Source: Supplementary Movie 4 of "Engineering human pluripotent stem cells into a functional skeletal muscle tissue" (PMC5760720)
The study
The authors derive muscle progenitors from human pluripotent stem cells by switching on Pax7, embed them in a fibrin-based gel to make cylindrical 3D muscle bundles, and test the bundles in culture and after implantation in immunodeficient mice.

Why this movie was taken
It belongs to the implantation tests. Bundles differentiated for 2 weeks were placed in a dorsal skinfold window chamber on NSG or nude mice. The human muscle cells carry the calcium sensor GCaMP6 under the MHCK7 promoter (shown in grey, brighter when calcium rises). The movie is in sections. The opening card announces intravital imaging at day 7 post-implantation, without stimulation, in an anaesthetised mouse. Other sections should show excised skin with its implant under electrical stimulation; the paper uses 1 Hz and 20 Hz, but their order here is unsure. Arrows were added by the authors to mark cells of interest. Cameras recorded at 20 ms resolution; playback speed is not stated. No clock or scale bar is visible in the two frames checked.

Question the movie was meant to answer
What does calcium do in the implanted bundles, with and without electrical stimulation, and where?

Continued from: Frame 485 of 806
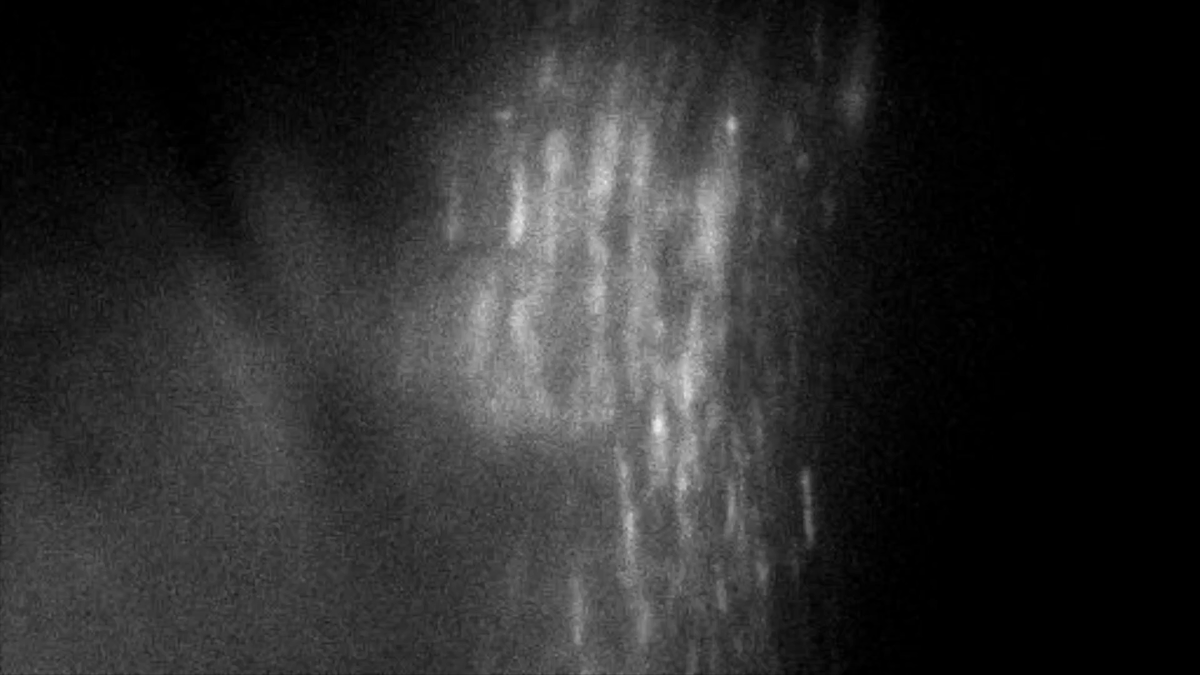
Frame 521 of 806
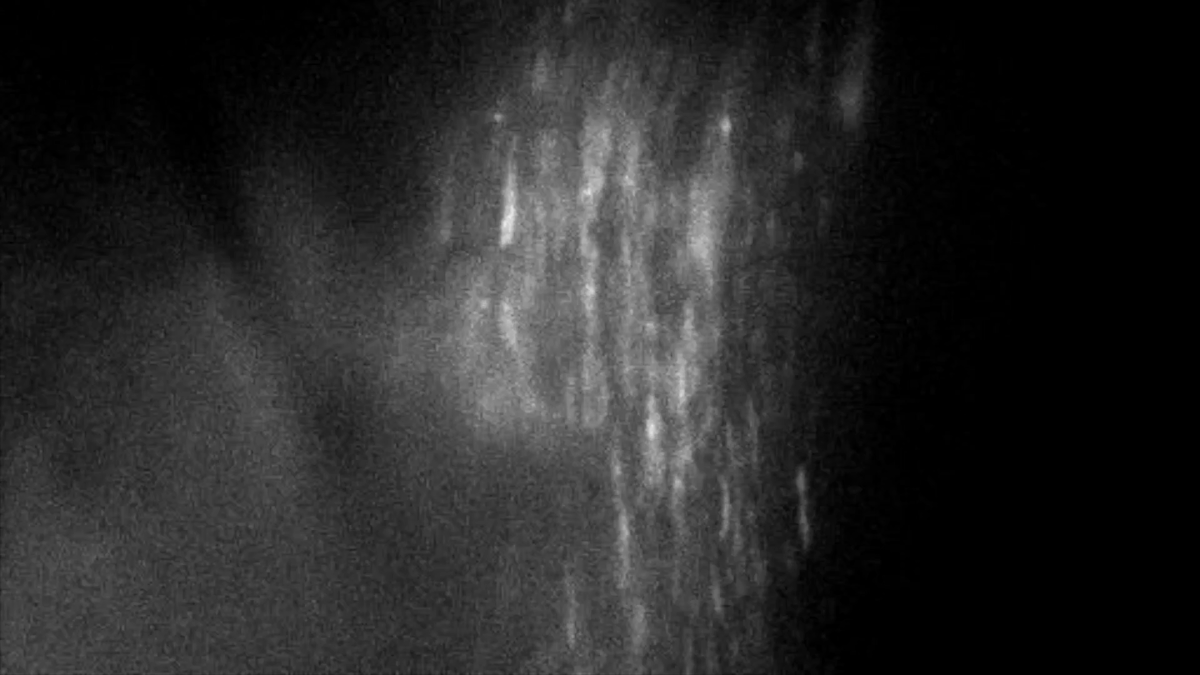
The grafted myotubes clear calcium together after the second paced release. The broad fibre beside the brightest short segment peaks about a third above rest within a few frames of the jolt, then loses half of that in roughly fifteen movie frames while its outline stays sharp. Its neighbours and the glow between fibres fade more modestly. The short segment stays bright and the dim tissue beside the bundle barely changes, arguing against bleaching or a lamp change.

A brief movement followed by a slow, shared decay is what a paced twitch should give, with RyR1 release ending quickly and SERCA clearance, slowed in appearance by GCaMP6, outlasting it. The second peak is at least as large as the first, so the stores had probably refilled in between.

The recovery is not followed to its end. At about frame 508 the movie jumps back to the rest before the first pulse, while the broad fibre is still about 14% above rest. The last, faint appearance of that fibre therefore belongs to the replay rather than to completed clearance.

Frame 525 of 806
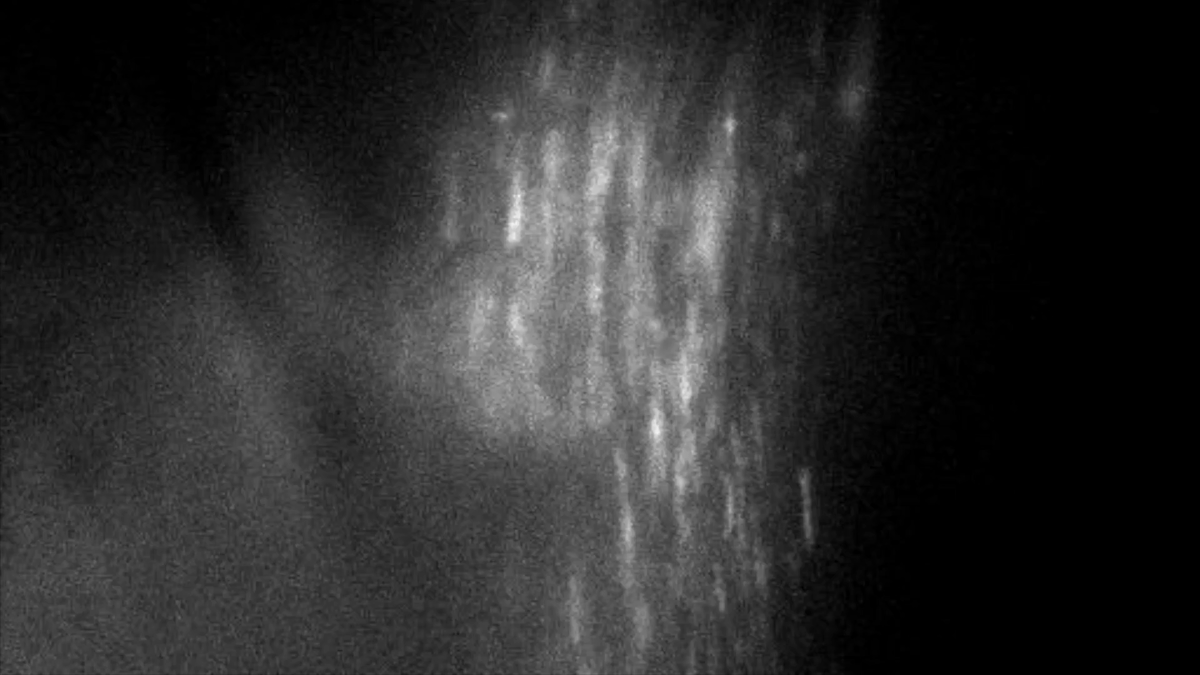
The movie shows the first paced release again, so it is not a further response of the graft. The rest frames, jolt and brightening match those around frame 433 down to the camera noise, and the roughly forty-frame gap since the previous jolt comes from the join between passes, not from pacing.

The second viewing does show how unequal the response is. The broad fibre beside the brightest short segment, faint at rest, becomes bright along its upper length and gains about a quarter. The fibre near the bundle's left margin and the wide one on the opposite side gain only around a tenth, and the short segment less still. One pulse therefore raises calcium across much of the bundle but strongly in one visible fibre. Differences in excitability, store content or sensor could explain this, and light scattered from the strong responder probably inflates its neighbours.

The rise takes only a few frames, as expected if RyR1 release is abrupt compared with SERCA clearance and GCaMP6 decay.

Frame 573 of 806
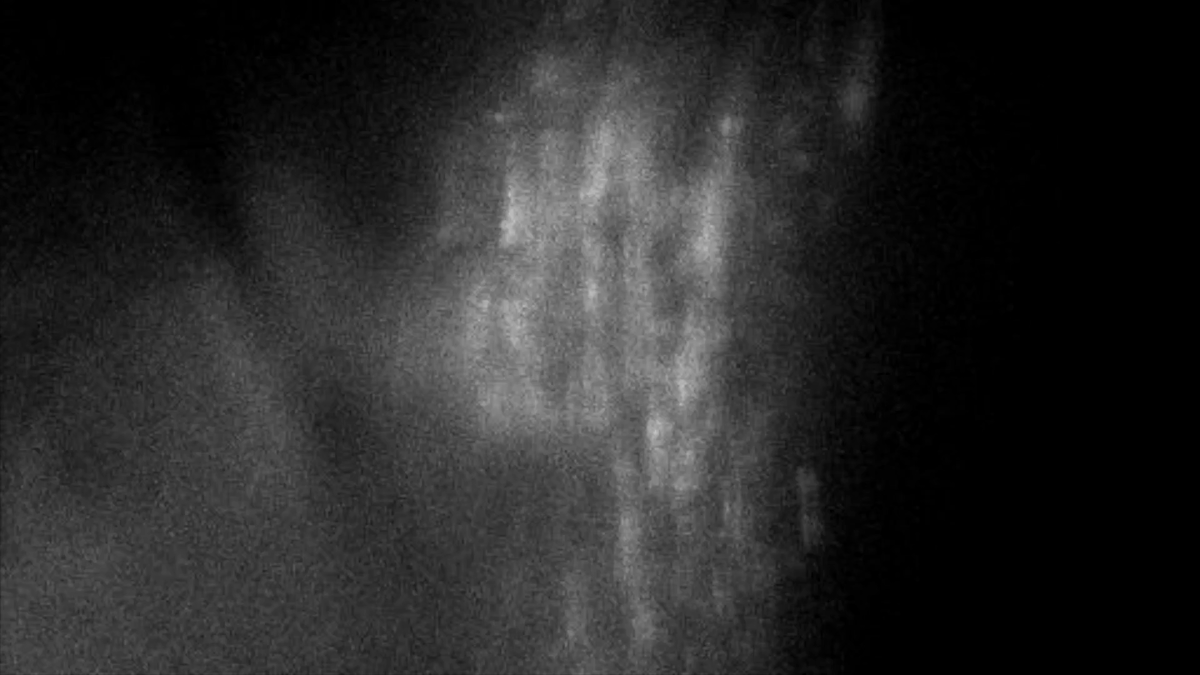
The first paced recovery and the second jolt are being replayed, so no new cycle of release is added. Within this pass, as in the first, the jolts lie fifty movie frames apart; that is the only genuine interval between pulses the section contains, and it would be one second if pacing is at 1 Hz as announced.

The broad fibre beside the brightest short segment fades almost to rest within that interval while the tissue stays sharp, so SERCA has time to clear most of a single release. The left-margin fibre and the glow between fibres weaken more modestly. Several others, including the wide fibre on the bundle's opposite side, hold much of their brightness because they rose little in the first place. Such fibres may be weakly excitable, poor in releasable calcium or rich in sensor with a high resting signal.

At the end the outlines blur because the bundle moves within one exposure. The gaps fill mainly by this smear, so the accompanying release is best judged once the fibres are sharp.

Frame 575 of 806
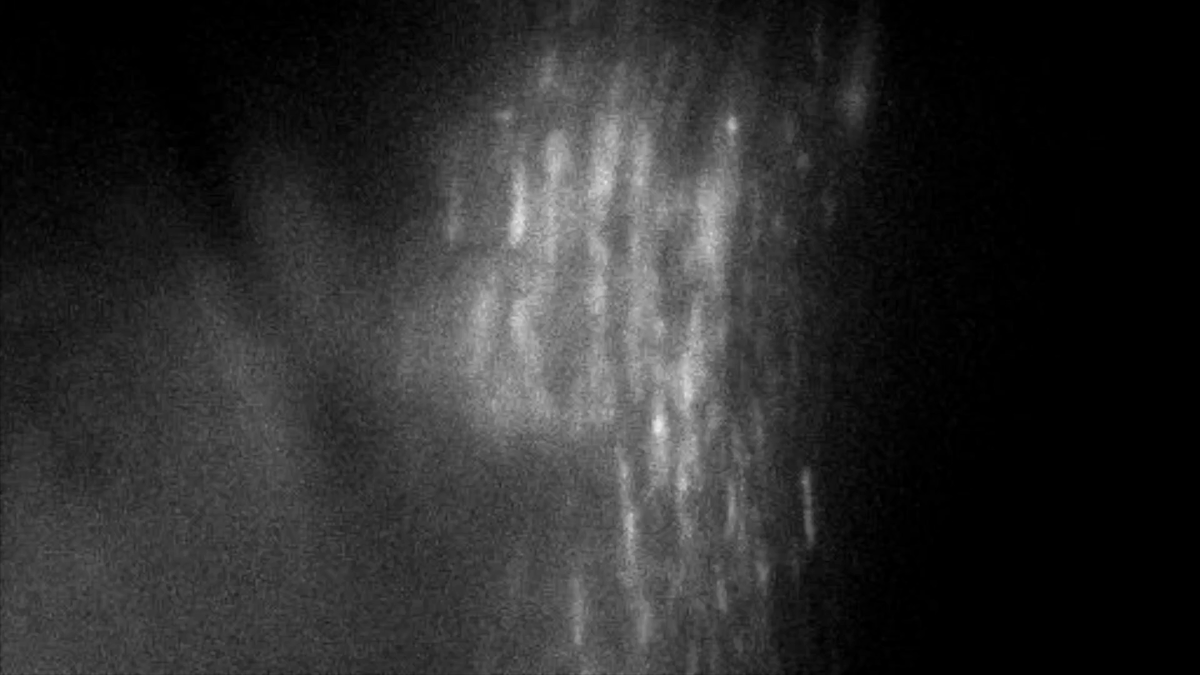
This is the second paced release shown again, not a third: it matches the one at frames 483 to 485. The recording therefore documents two pulses, each followed by a shared calcium rise.

As the bundle sharpens, the broad fibre beside the brightest short segment stands out along its upper length, the left-margin fibre re-emerges faintly, and the glow between fibres is raised although the outlines are sharp. The short segment and the lone edge fibre mainly regain definition, so refocusing explains most of their change.

The tissue springs back within about four to six movie frames, while calcium signal lasts for tens. RyR1 release is probably brief, with SERCA clearance and GCaMP6 decay lagging behind. If the pulses are one second apart, the whole movement takes about a tenth of a second, which seems fast for immature human fibres. Fast host skin muscle, driven by the same pulse, may therefore supply some of it. Motion alone would not show graft contraction; the calcium rise is the better evidence that the graft responded.

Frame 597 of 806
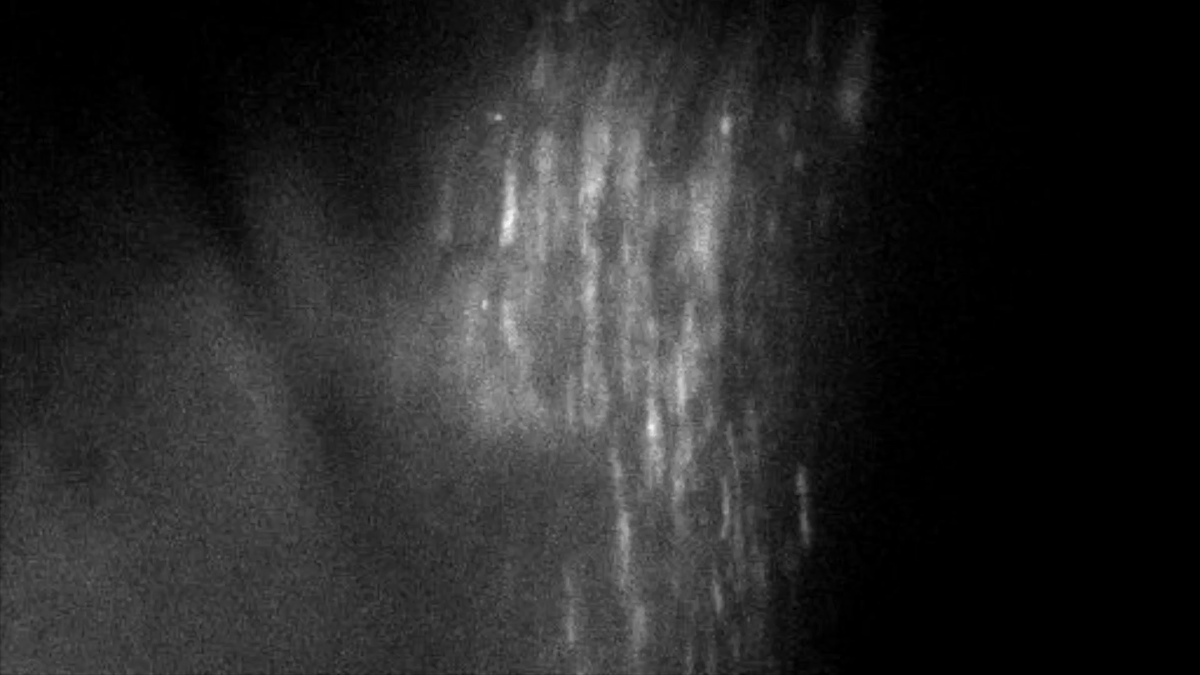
The second paced recovery is replayed: the grafted myotubes clear calcium in sharp focus, exactly as after frame 485. The broad fibre beside the brightest short segment fades progressively along its upper length, and the left-margin fibre and the glow between fibres weaken too. The short segment stays bright and the tissue beside the bundle barely changes, which again argues against bleaching. The wide fibre on the bundle's opposite side dims by under a tenth, so it probably follows the pulses weakly.

SERCA uptake, with GCaMP6 decay added, probably accounts for the gradual fall. The section ends before it is complete, with the broad fibre still about 14% above rest. Across the two recorded pulses, the second release was at least as large as the first, which suggests stores refill between pulses, but two pulses cannot show how well responses hold up.

A bright point within the fading left-margin fibre persists, so it probably reports concentrated sensor or autofluorescence rather than that fibre's cytosolic calcium.

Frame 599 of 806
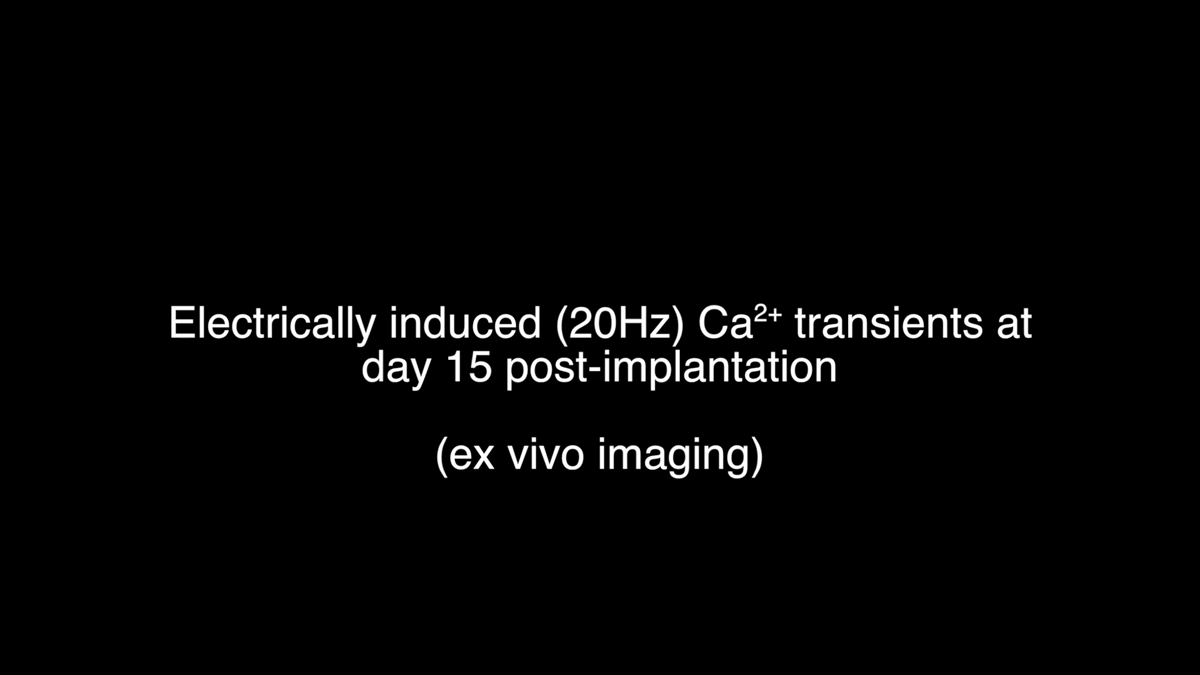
The same day 15 preparation type is now to be driven at 20 Hz, which asks whether the grafted myotubes can sustain calcium release instead of resetting after each twitch. No cells are visible yet. The 1 Hz section has given the comparison: two shared releases, each raising the bundle's light by about 15% and mostly cleared within the interval.

At 20 Hz pulses arrive every 50 ms, while the fading just seen took tens of movie frames, probably hundreds of milliseconds. RyR1 should therefore release again before SERCA has cleared the last pulse, so calcium should sum to a raised plateau and twitches should fuse into a held contraction, as in tetanus. Engineered bundles of primary human myoblasts fuse their twitches and show larger GCaMP6 transients as frequency rises (PMC4337710). GCaMP6's slow decay would also merge the pulses, so a smooth plateau alone cannot prove fused cytosolic calcium. A sagging plateau could mean failing excitation or store depletion, and a fall after the train would show that clearance still works.

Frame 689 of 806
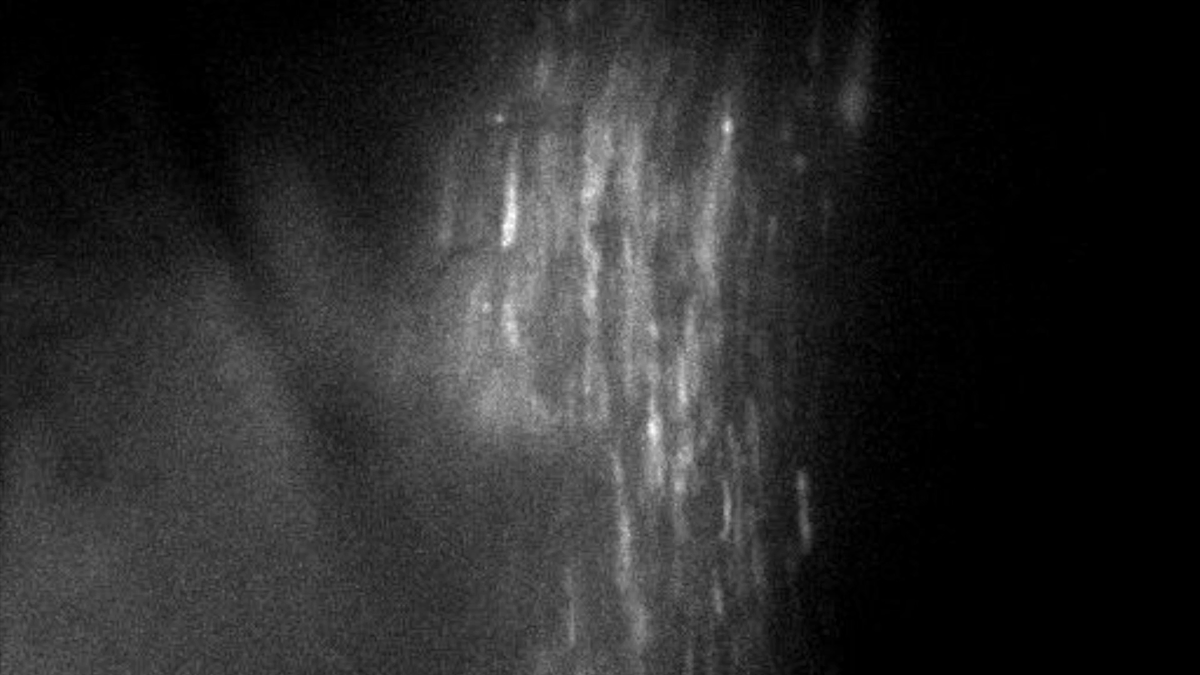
The grafted myotubes are back in view for the 20 Hz test, apparently in the same stretch of bundle that twitched during 1 Hz pacing: a similar bright short segment, lone edge fibre and dim neighbouring tissue recur. If so, responses can be compared within the same fibres, provided the display scaling is unchanged.

This first view after the card cannot show whether the train has begun. The fibres are sharply outlined, so the tissue is not in rapid motion, but that fits rest before the pulses as well as a steadily held contraction. The broad fibre beside the short segment is faint, as it was late in its 1 Hz recovery, which slightly favours low resting calcium.

A train that recruits RyR1 should move the bundle at onset, then keep the broad and left-margin fibres bright beyond a single twitch's decay. The short segment, which barely followed 1 Hz pulses, offers a useful internal reference.

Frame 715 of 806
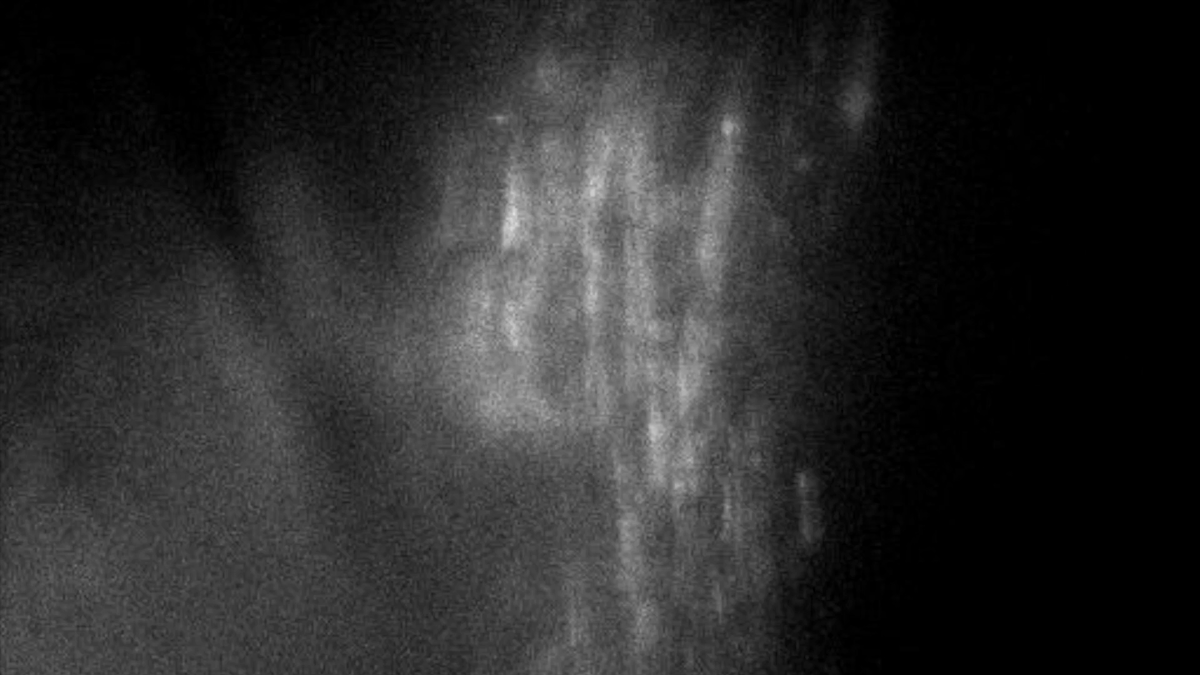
The grafted myotubes rest through most of this interval, then the tissue moves, probably as the 20 Hz train begins. The fibres hold their positions, outlines and brightness, and the broad fibre beside the short segment stays faint. This settles the last note's question in favour of rest, with low calcium in the responsive fibres, rather than a contraction already held. No fibre fires spontaneously, though the window is too short to say such firing has stopped by day 15.

The fibres then blur together within two movie frames. The lone edge fibre appears in two positions side by side, so the bundle was shifting during the exposure, and this smear spreads light between the fibres. Light summed over the bundle has risen by only about 3%, so RyR1 release is probably just beginning and movement is visible almost as soon as calcium is.

The onset resembles a 1 Hz jolt, and host skin muscle may again contribute to the movement. Those jolts settled within about six movie frames; a displacement that persists, with glow that builds instead of decaying, would indicate summation.

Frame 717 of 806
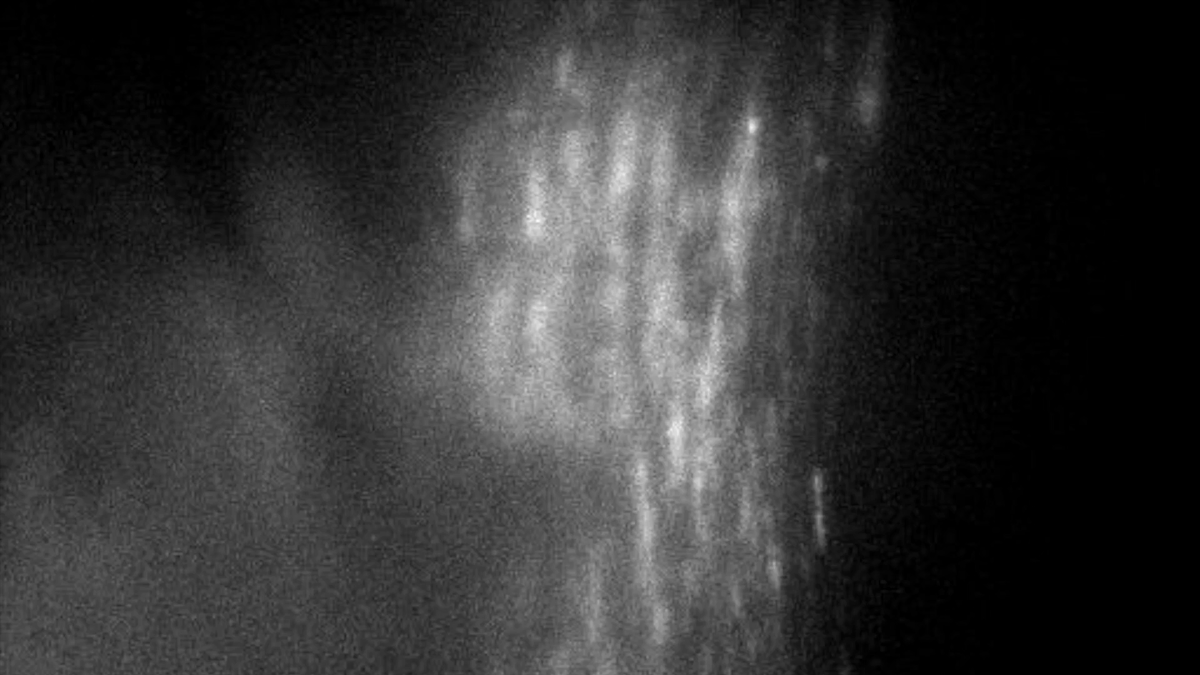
Grafted myotubes release calcium in response to what is probably the 20 Hz train, and already more strongly than to a single pulse. As the bundle partly sharpens within two movie frames, light summed over it rises to about 30% above rest, twice the largest rise after a 1 Hz jolt. The fibres that followed 1 Hz light up again: the broad fibre beside the short segment gains nearly a third, and the left-margin fibre emerges. The wide fibre on the opposite side, a weak responder at 1 Hz, now gains about a fifth. The short segment changes little.

The tissue deforms as it moves. Central fibres shift sideways about twice as far as the lone edge fibre, and the whole displacement exceeds that seen at 1 Hz. Such uneven strain fits contraction pulling within or beside the graft, though host muscle could still cause it.

The larger first step may mean that a second pulse has already added to the first, or that this stimulus recruits more fibres. A brief interval cannot separate these; a signal that keeps building would show summation.

